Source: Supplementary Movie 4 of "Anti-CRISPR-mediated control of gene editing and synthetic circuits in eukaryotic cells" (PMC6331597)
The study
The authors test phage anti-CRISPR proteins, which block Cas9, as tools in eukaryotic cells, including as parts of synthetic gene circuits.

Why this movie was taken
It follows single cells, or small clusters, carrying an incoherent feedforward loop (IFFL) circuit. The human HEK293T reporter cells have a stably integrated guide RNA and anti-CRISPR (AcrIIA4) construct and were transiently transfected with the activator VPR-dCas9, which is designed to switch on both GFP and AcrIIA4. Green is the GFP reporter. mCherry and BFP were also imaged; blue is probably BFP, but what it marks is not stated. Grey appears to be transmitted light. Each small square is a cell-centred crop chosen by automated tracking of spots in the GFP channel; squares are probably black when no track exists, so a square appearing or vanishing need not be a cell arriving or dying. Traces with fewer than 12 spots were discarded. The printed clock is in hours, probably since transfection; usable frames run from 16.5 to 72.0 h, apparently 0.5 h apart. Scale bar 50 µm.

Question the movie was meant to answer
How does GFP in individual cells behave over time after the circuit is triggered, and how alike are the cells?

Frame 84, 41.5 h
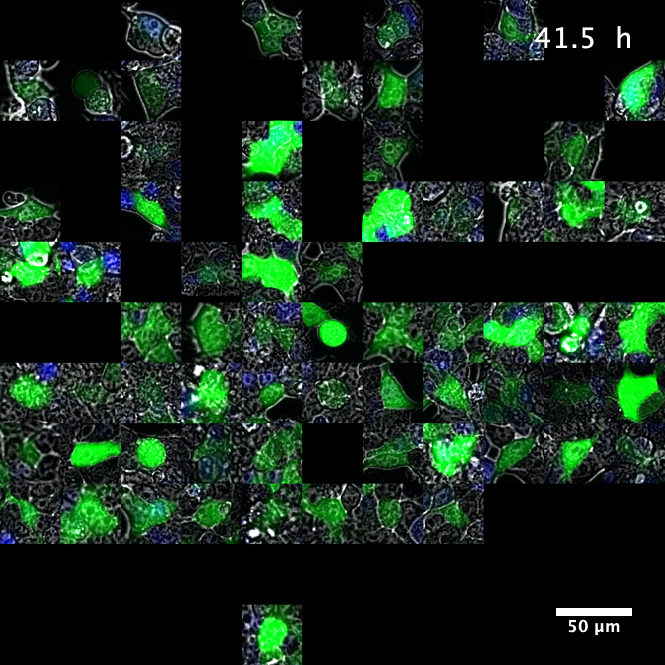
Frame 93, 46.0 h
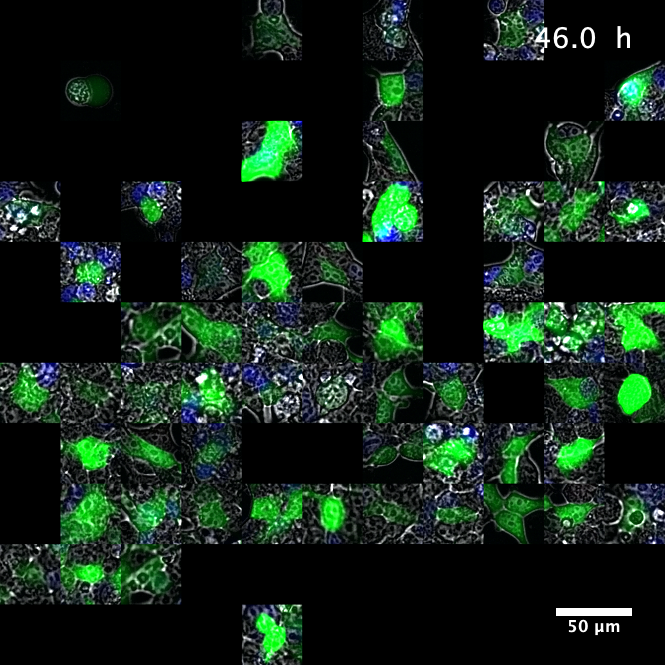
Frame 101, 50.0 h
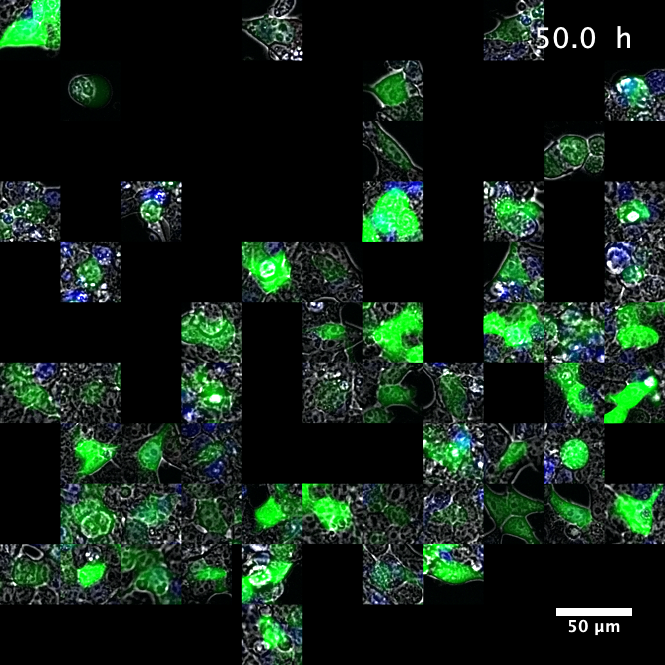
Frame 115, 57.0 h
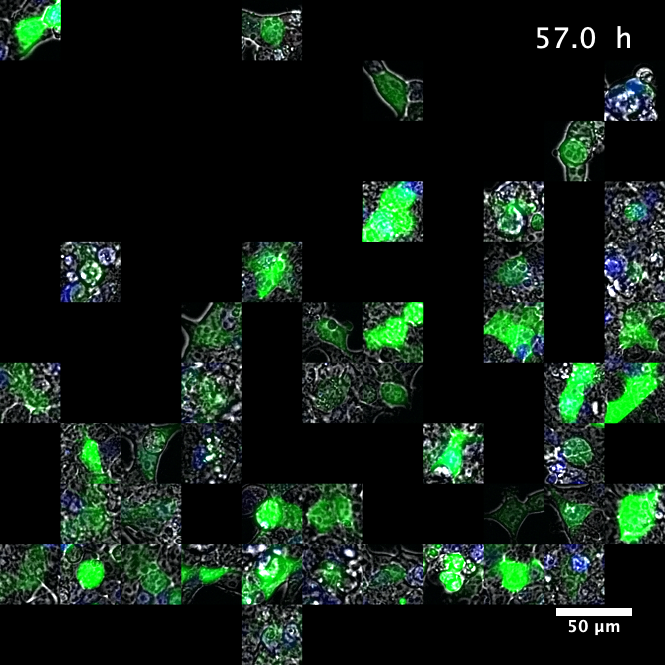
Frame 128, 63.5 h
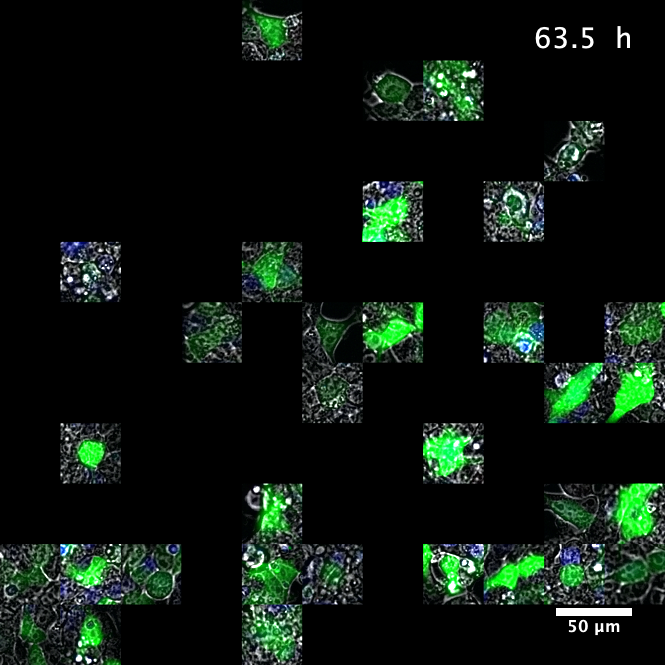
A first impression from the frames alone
One cell swaps GFP for BFP: GFP falls over many hours while BFP persists or rises. Seen: an attached, very bright GFP cell becomes mixed GFP/BFP from about 40 h. It loses GFP through about 51 to 54.5 h, and by 56 to 57.5 h it is a rounded, blebbing, BFP-rich body with little GFP. Inference: if BFP comes from the transfected DNA, a GFP fall with BFP retained argues against simple plasmid loss or whole-cell leakage as the sole cause, and would fit AcrIIA4 shut-off. Established knowledge offers another route: many GFPs lose fluorescence in acid more readily than some blue proteins, and dying cells can become autofluorescent, so acidification or death could give the same swap. A BFP-rich neighbour sliding over the cell is also possible. The two-marker trajectory is more informative than GFP alone.

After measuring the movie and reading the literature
Activator rises while its green reporter fades
In one very bright green human cell, the blue-tagged protein meant to switch on the green reporter built up several-fold about three hours after the cell divided, yet green showed no visible rise and then fell about tenfold; why it fell could not be tested, and the cell was probably becoming sick.

The swap is real in this cell, but its cause could not be tested: the movie shows no anti-CRISPR level, no viability marker and clipped green.

The crop comes from Supplementary Movie 3, so the neighbours could be followed. The bright green cell divides at about 36 h. About 3 h later a compact, nucleus-sized blue spot grows in place, from 34 to 150 in 2.5 h. Green then falls about tenfold between 43.5 and 56.5 h, half-life near 4 h. The large blebbing blue body seen late is mostly a neighbour. Blue is lowest when green is highest, so it is not bleed-through. Death autofluorescence alone is unlikely to explain it: only 2 of 171 refractile-object observations exceed 120, both at a time when the followed cell is itself refractile.

The supplement shows that blue is the activator, VPR-BFP-dCas9, but the paper plots only GFP and mCherry. The timing matches PMC8776997, in which transfected plasmids are expressed 2-5 h after mitosis. One further cell, dim but spread, divides and gains nuclear blue without more green.

That makes 2 of 83 falling tracks. In general blue does not rise as green falls: it rises in 19, falls in 21, is flat in 3 and is low in 40. Of 35 cells with blue at the green peak, only 13 kept at least 80%.

Anti-CRISPR shut-off is a fair inference for lack of new green. Bright blue spots at 49.5-64.5 h are green in 96-97% of cases in activation-only cells, 6-14% in feedforward cells and 0-4% with constitutive anti-CRISPR, and 0 of 22 activation-only onsets lost half their displayed green. But activation-only green is plotted on a scale about 16 times larger and is clipped in the movie, so visibility explains part of this. Early in that control only about 30% of blue spots were green, and just 2 of 6 green-negative onsets turned green.

Desensitisation by a first pulse is weaker still. In the feedforward field, 31 of 32 green-negative cells gaining blue stayed negative without any visible earlier pulse.

Sickness is a close rival for the fall. A refractile edge appears from about 40.5 h and the clump blebs at 55 h. The fall is also faster than the 6.5 h track median, although fast decline is not unique: the measured feedforward mean falls faster than the authors' model. About 85% of green went before overt blebbing.

Raw three-channel traces aligned to division, with a viability dye, would decide it.

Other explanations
1. Slow sickness or death causes the GFP loss (leak, degradation or acid quenching). About 40% as main cause. For: refractile edge from frame 82, rounding, BFP outside the nucleus-sized spot rising after frame 84, clump blebbing at 55 h. Against: about 85% of GFP was lost before overt blebbing at frame 111; tile 2,7 does not round up after division.
   1a. The blue itself is death autofluorescence: about 5%. Test run: of 171 refractile-object observations over 11 frames of Movie 3 (repeats of the same object possible), 16 exceed B-R 60 and 2 exceed 120; the followed cell reaches 130-180. Both >120 are at frame 100, when the followed cell is itself refractile. Median 27-40 after frame 100 shows some blue haze does accompany dying cells.

2. Neighbour, or sister daughter, lying over or under. About 10%. Against a passing neighbour: window BFP rises from 66k to 123k over frames 78-86 while nearby nuclei stay separate. A closely overlapping sister cannot be excluded.

3. GFP bleed-through into blue: rejected, BFP is lowest when GFP is highest.

4. Bleaching, focus or gain: about 5% for the fall. Field 99th-percentile GFP drops only from about 77 to 52 against more than tenfold in the cell.

5. Plasmid or activator loss: contradicted in this cell by the BFP rise. It is not excluded for other cells, since BFP falls in 21 of 83 falling tracks.

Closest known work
Nearest, opened in passages: PMC8776997. Transfected plasmid is expressed only after mitosis, 2-5 h after chromosome segregation (median 150 min, n=594, HeLa; same median in U2OS). Same: BFP appears about 3 h after division in 2 cells here. Differs: no circuit. 
PMC6331597 (opened; source): same circuit and GFP pulse; activator BFP not traced or tied to division.
PMC11669156 (opened in passages): VPR-dCas9/AcrIIA4 feedback controller in mammalian cells; same protein pair, different topology; the passages read do not show this swap.
Not opened, abstract openings only: PMC5021367 (theory of feedforward loops desensitised to sustained input); PMC8257781, PMC7492461 (mammalian feedforward circuits buffering dose or burden).
Left as new: only the pairing, in 2 cells, of post-mitotic activator rise with no visible reporter rise in this circuit.

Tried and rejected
A GFP-to-BFP swap as a general feature: rejected. 6 of 83 falling tracks passed BFP more than doubling and rising >40; 2 held up on viewing, most others being neighbours' nuclei. Direction of BFP across the 83: 19 up, 21 down, 3 flat, 40 low.
First onset tracker: missed the followed cell, so discarded. Second tracker: found its onset (frame 78) but lost it at frame 93; its '3 of 3' IFFL falls are not used, one being a jump between cells and one leaving the fixed view. The same linking errors could affect its 32 GFP-negative onsets and CRISPRa counts, so these are approximate.
CRISPRa 0/22 is weak because of clipping. Blue in Movies 1-2 is estimated by subtracting the channel minimum and is approximate where mCherry is present.
Tile 2,7 is not in the Movie 3 field (match at most 0.50), so its surroundings could not be checked.

